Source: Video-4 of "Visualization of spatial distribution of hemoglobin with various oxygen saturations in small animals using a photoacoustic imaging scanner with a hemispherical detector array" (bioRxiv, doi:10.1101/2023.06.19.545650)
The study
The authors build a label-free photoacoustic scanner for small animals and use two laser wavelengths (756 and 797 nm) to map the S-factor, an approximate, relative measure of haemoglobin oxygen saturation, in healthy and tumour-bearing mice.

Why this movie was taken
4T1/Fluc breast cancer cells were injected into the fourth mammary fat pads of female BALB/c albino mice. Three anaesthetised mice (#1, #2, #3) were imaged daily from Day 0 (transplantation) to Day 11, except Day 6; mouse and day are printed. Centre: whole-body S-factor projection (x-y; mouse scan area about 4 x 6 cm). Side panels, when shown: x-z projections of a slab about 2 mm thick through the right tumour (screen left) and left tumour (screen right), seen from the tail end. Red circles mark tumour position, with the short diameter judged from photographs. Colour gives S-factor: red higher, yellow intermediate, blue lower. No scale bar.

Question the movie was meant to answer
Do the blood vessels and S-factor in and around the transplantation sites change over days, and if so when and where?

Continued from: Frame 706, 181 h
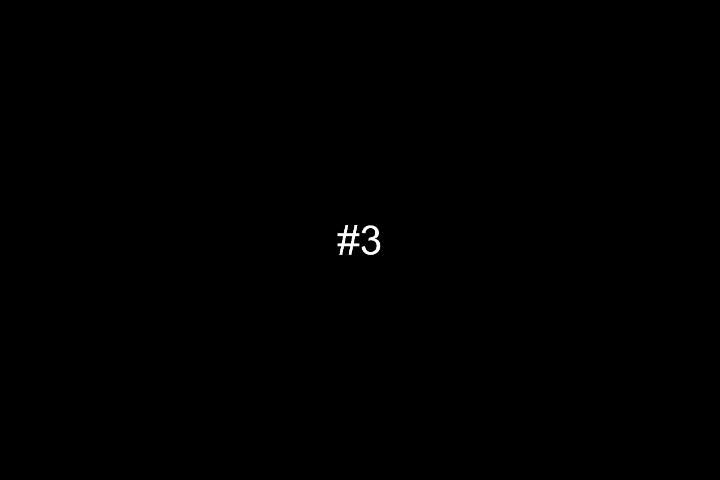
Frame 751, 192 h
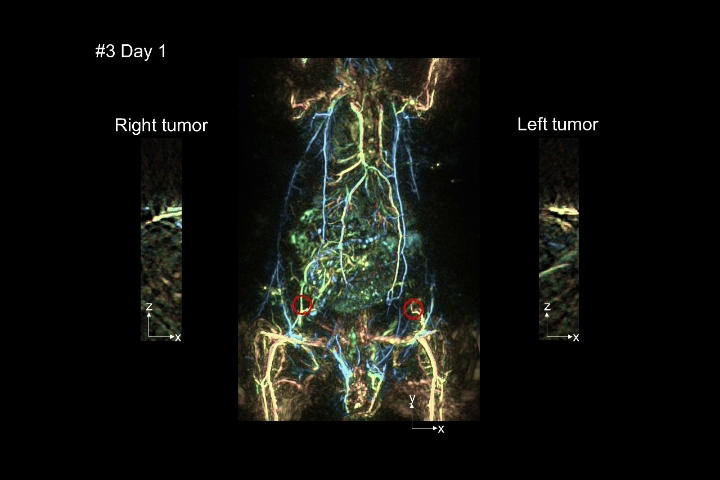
Mouse #3 repeats the Day 1 shift seen in the other mice, with more low-S-factor blood in its groin and perineal veins, while one left groin branch goes the other way. On Day 0 its outer groin trunks and perineal vessels read largely intermediate-to-high, with no tumour-like knot. By Day 1 the outer trunks, especially the right, read lower and the flank veins are more conspicuous, while the femoral bundles stay high. A third occurrence strengthens the idea of slower venous flow with greater extraction, perhaps a shared handling or anaesthetic effect.

At the left site, a kinked, high-S-factor branch now reaches the circle, and the depth section gains a bright vessel beneath the skin. One day favours dilation from injection-related inflammation, or a vessel shifted or folded as the hind limb changed posture, over sprouting. The vessel through the right circle was already present on Day 0; branches now converging there are probably partly mesenteric, rearranged with the gut.

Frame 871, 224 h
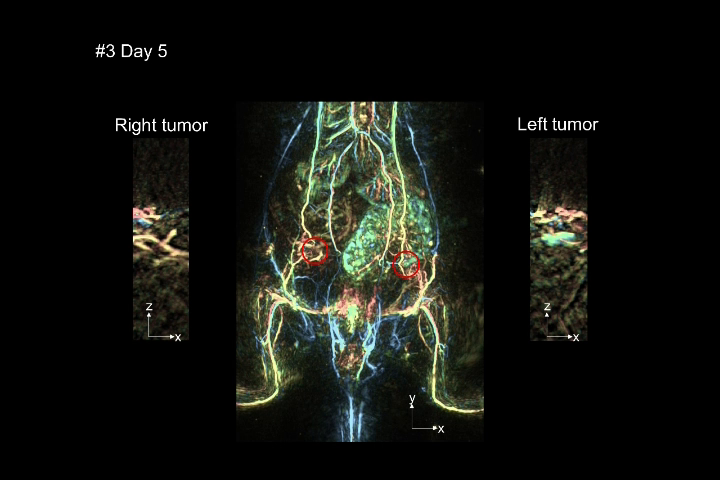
Mouse #3's transplantation sites have now built oxygen-rich vascular tangles on both sides, repeating the Day 3–4 response of the other mice. Day 1's kinked left branch curled further on Day 2, so it was probably an early stage rather than just a fold from posture. By Day 3 compact, curled high-S-factor vessels already filled both circles. By Day 5 each groin trunk runs into a fine, winding network, and the depth sections show thick, branching high-S-factor vessels on the right and a crowded shallow layer on the left. The intermediate-S-factor body beneath that layer may be gut.

The inner flank vessels, mostly low headward on Day 1, now read intermediate-to-high from the sites toward the chest. The left one had risen along its whole length by Day 3, dipped on Day 4 and rose again, and the right joined it by Day 5. Because the outer flank, perineal and tail veins stay low, as the flank vessels do throughout in a healthy mouse of the same study, a local cause is likely: probably under-extracted blood draining through dilated or shunting channels, as in mouse #2 but earlier and on both sides. Flow direction remains unseen, and adjacent arteries could contribute.

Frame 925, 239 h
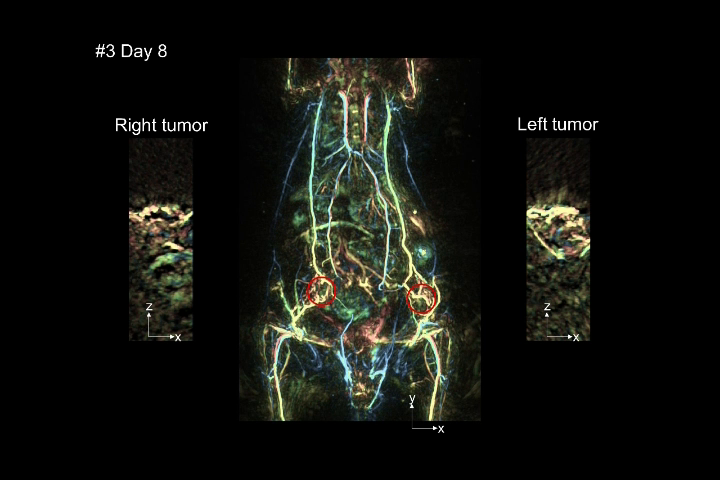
Mouse #3's vascular tangles are reorganising into nodules supplied from their rims, as in the other mice. By Day 7 the fine networks had gathered into compact, ring-like loops of high-S-factor vessels, and by Day 8 stout branches run around the left site's edges while winding vessels fill the right. The left depth section shows vessels above and below a mixed interior with scattered low-S-factor spots, consistent with a growing mass that displaces or recruits vessels. The right has a high-S-factor cap but a less defined core, so neither is yet clearly oxygen-poor.

Both inner flank vessels remain high near the nodules, fading to intermediate toward the chest. The internal thoracic–epigastric vessels rose on Day 7 and fell by Day 8, so this persistence favours sustained local outflow of under-extracted blood, probably through low-resistance channels, over a passing flow state.

The large left abdominal gut structure has left its former place, uncovering midline vessels that are probably mesenteric.

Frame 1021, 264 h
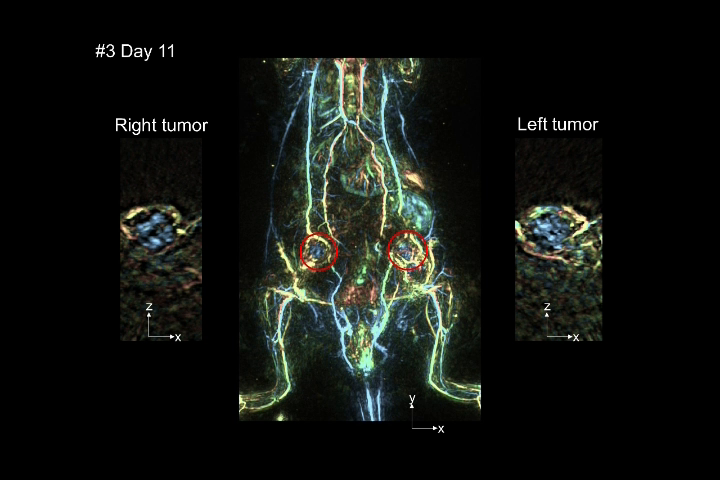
Mouse #3's nodules have developed oxygen-poor cores inside oxygen-rich rims, completing the pattern seen in the other two mice. Low-S-factor signal first gathered in both cores on Day 9, was clear by Day 10 and is dense by Day 11, while the circles have widened from about 5 to 6.5 mm. The depth sections show high-S-factor vessels arching over each core, and on the left also running beneath it. Because the internal thoracic–epigastric vessels have risen since Day 8, a systemic fall is unlikely; tumour extraction, or slow or pooled blood, fits better.

Both inner flank vessels now read lower toward the chest, so the outflow I called sustained has at least partly waned or is carrying more deoxygenated blood. Meanwhile, vessels link the nodules with the perineum: a high-S-factor one reached the right nodule on Day 9, falling toward the perineum, and by Day 11 a thicker, intermediate one reaches the left nodule region while the right link reads low. These are perhaps alternative drainage routes, like that of mouse #1's left nodule. Below the left circle, a smaller ring encloses another low-S-factor centre, possibly a second tumour lobe or the inguinal lymph node.

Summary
Haemoglobin in circulating red cells supplies the signal, so the S-factor shows relatively how much oxygen blood carries into tissue and how much remains after extraction. On Day 0 all three mice had orderly, branching groin vessels. By Day 1 (8, 103 and 192 h) their groin blood had partly shifted to lower S-factor, probably through slower flow and more extraction.

The left sites gained forked, kinked or winding branches on Days 1–2. Oxygen-rich tangles or winding vessels followed by Days 3–5 at mouse #1's left site (31–42 h), with a weaker, later response on the right. They formed on both sides by Days 3–4 in mouse #2 (125 h) and by Day 3 in mouse #3 (204 h). By Days 7–8 these vessels were arranged around growing nodules. Low-S-factor cores began on Days 8–9 in mouse #2 (151–156 h) and on Day 9 in mice #1 and #3, and were clear in all by Day 11 (81, 173 and 264 h), with some mixed days between. Tumour cells probably extracted oxygen faster than it was replenished, while rims stayed better supplied. Systemic flow varied throughout.

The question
The movie answers clearly that vessels and S-factor changed, where and roughly when, but only partly why. Vessels around most sites became winding and high in S-factor from about Day 3, and interiors became low from Days 8–9. Mouse #1 Day 0 and Day 7 show orderly groin vessels and then left-sided remodelling. Mouse #2 Day 2 and Day 11 show sparse local vessels and then rimmed nodules. Mouse #3 Day 11 shows the core–rim contrast best, above all in its depth sections. Without sham injections, the frames cannot separate tumour effects from injection inflammation, sprouting from dilation, or oxygen extraction from slow, pooled blood.

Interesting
First, oxygen-rich tangles preceded visible low-S-factor cores by several days. Early vessel recruitment may therefore begin with inflammation or tumour secretions rather than severe hypoxia. A kidney-tumour window-chamber model also had well-oxygenated new vessels, 50–80% saturated on Day 8 (PMC4123308). Confidence is moderate for the order and low for the cause, since small hypoxic pockets would escape detection. Sham injections, VEGF blockade and pimonidazole staining on Days 2–5 would test this.

Second, likely draining vessels became oxygen-rich near the sites: flank vessels at mouse #1's left site (Days 3 and 9–11), in mouse #2 (from Days 4–5 on the right and Day 9 on the left) and in mouse #3 (from Day 3), and a perineal route at mouse #1's left nodule (Days 9–10). In the study's healthy mouse the flank vessels read low from end to end. Shunting rim channels may have returned under-extracted blood in amounts that varied with flow, falling farther headward late in mouse #3. Confidence is low to moderate because flow direction is unseen. Doppler ultrasound and tracer transit would test it.

Third, mouse #1's left site remodelled earlier and more strongly than its right, despite shared systemic physiology and similar final circle sizes (about 6.2 and 6.5 mm). Nodule size alone therefore does not explain it; injection depth, local inflammation or pre-existing vessels could set the pace. The asymmetry is clear but comes from one animal; luciferase imaging with measured cell doses on each side would test it.

